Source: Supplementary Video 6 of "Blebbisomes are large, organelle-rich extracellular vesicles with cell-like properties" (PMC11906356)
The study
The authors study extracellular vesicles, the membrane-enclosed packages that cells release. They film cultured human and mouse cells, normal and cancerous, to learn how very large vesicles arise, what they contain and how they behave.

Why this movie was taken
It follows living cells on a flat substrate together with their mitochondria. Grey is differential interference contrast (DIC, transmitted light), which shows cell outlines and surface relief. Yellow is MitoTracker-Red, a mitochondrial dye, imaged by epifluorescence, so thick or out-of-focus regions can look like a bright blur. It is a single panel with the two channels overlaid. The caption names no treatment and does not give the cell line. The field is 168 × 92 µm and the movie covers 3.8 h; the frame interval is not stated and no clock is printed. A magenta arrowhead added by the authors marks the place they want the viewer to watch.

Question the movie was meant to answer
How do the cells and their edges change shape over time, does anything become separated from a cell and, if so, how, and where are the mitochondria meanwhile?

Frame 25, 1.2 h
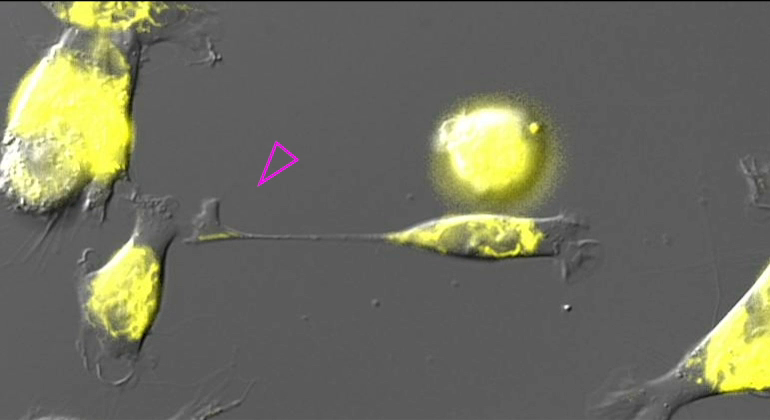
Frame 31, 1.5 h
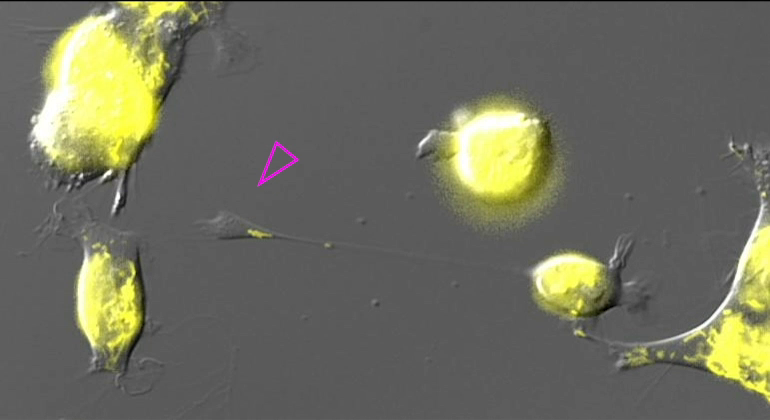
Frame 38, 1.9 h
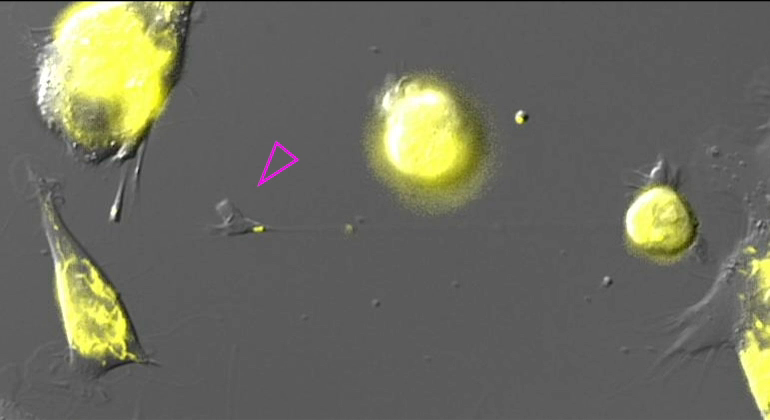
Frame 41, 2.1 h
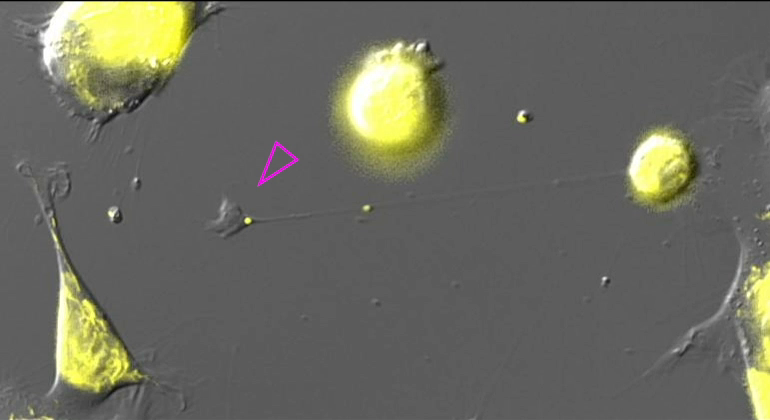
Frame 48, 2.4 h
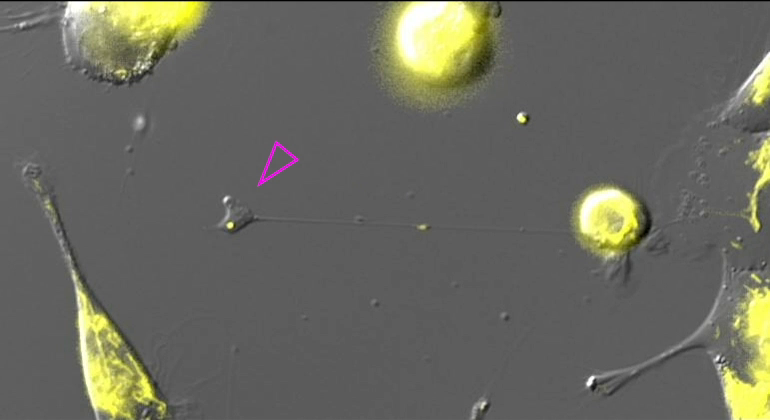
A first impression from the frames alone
A second, unmarked particle carrying mitochondrial label is left by or near the rounded cell and keeps its label for over two hours. Seen: a bead about 2-3 µm wide sits at the rounded cell's edge at 1.2 h and stands free at 1.4 h. It is hidden by the cell at 1.5-1.8 h, then stays fixed and labelled from 1.9 h to the end. The label fills only one side of the body outlined by DIC, as if a single mitochondrion sat in a small vesicle. No tether or stretched foot precedes it. Inference: if the rounded cell released it, this is a different route from the arrowhead event, such as a pinched bleb or direct expulsion. It might instead be debris or an earlier remnant uncovered by the cell.

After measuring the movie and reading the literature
A labelled bead appears behind a rounded cell
In one event, a round bead about 3 micrometres wide carrying mitochondrial dye appears where a rounded cancer cell has just passed over bare ground, and a labelled bead then sits there for nearly two hours, but the film cannot show whether that cell made it or a drifting fragment stuck there.

What cannot be tested comes first. The movie has 23 distinct images about 10 min apart, the bead's arrival happens under the cell's glare, and my search for it there failed. There is no membrane marker, no second mitochondrial marker and no second event. The source of the bead is therefore undecided.

What is seen is one real object. In 5 of 5 images up to 0.7 h the two places where it later sits are bare in both channels. The rounded cell covers the area at 0.9-1.1 h. At 1.2 h a compact labelled bead lies at its trailing edge and at 1.4 h it stands free. The cell returns and hides it; from 1.9 h a labelled bead is exposed in 12 of 12 images to the end. It measures 3.2-3.6 um in DIC. Its label fluctuates (3760-6026) without net loss and is like that of the authors' marked blebbisome. Most small particles measured have no yellow signal: 6 of 7 readings are zero and one is 18, so this is not DIC bleed-through.

The first reading needs two corrections. The bead before and after the covered gap lies 4.9 um apart while static specks hold still. Either the cell moved it or there were two beads, so label retention is shown directly for about 1.8 h, and longer only if it is one bead. The 'one-sided' label is largely explained by DIC shading and an offset in the same direction in 13 of 13 images.

Two explanations are nearly level. The cell may have shed it: timing and place fit, the cell throws out blebs, and the source paper's purified large oncosomes are round, non-blebbing and can hold mitochondrial protein, though with low membrane-potential dye. Or a labelled fragment stuck there or was carried in: one free labelled particle of similar size appears in a single image at 1.4 h and is gone in the next, and the shift suggests that cells can drag such a bead. A migrasome is less likely but not excluded.

The paper does not mention the bead, and Fig. 1e, made from this movie, crops it out. Shedding of 2-3 um vesicles by amoeboid cancer cells and mitochondria leaving in vesicles, including blebs, are known. Repetition is untestable: 0 of 4 other movies opened show a mitochondrial channel. This is one ambiguous, probably ordinary event; nothing here establishes a second release route.

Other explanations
1. Labelled fragment or apoptotic debris that drifted in and stuck, or was carried on the cell and dropped (about 40%). For: one free, out-of-focus labelled particle of about 3 um (peak 36) at (636,306) in frame 28, absent in the images before and after; if the bead is the same one throughout, it moved 4.9 um with cell contact, so carriage is plausible; the site was hidden at frames 18-21. Against: it must have landed, or been dropped, within the short time the cell covered that spot.
2. Migrasome or remnant of a retracted foot (about 12%). For: the cell moved away from it; migrasomes are 0.5-3 um; a labelled spot sits in the neighbour's tether. Against: no fibre seen in any image, though 10-min sampling and glare make this weak; brighter relief than the migrasomes of Video 12.
3. Earlier remnant on this ground, merely uncovered: excluded at the two measured sites in 5 of 5 images.
4. Optical artefact, drift or bleed-through (under 3%): 14 images, registered specks, unlabelled particles dark in yellow.

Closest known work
Nearest, opened: PMC11906356 (source paper). Same: round, non-blebbing large oncosomes with mitochondrial protein patches, and a mitochondria-bearing vesicle in this very movie. Differs: purified oncosomes, larger on average, no formation filmed; this bead not mentioned.
PMC4484459 (opened, passages): large oncosomes of 1-10 um, modal 2-3 um, shed from amoeboid blebbing prostate cells, live release shown. Differs: no mitochondrial imaging in passages read.
PMC10560436 (opened, passages; review): mitochondria leave in migrasomes, exophers and outward-budding blebs. Differs: other cells, often stressed.
PMC9446449 (opened, passages): MSC vesicles with MitoTracker-positive mitochondria, clusters up to about 1 um. Differs: smaller, flow cytometry.
PMC10753850, PMC10952477: search openings only, not opened; commentary on bleb-derived vesicles and review of apoptotic vesicles carrying organelles.
Left as new: only the uncaptioned bead itself; no new route is shown.

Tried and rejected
Hidden full-rate frames: none. Bead already on the ground: rejected at measured sites, 5 of 5 images. Stage drift as cause of the 4.9 um shift: rejected. Loss of label: none net, though it dips to 3760 at frame 51. One-sided label as one mitochondrion: not supported. Finding the bead at frames 18, 21, 31, 35: failed, no better than cell texture, so it says nothing on origin or identity. Mask at frame 25 merged two cells (17018 px) and was not used. One 'float' reading at frame 58 was a cell edge and was discarded; the 'float' at frame 11 is a tiny bright DIC speck with yellow peak only 12, not counted as labelled.

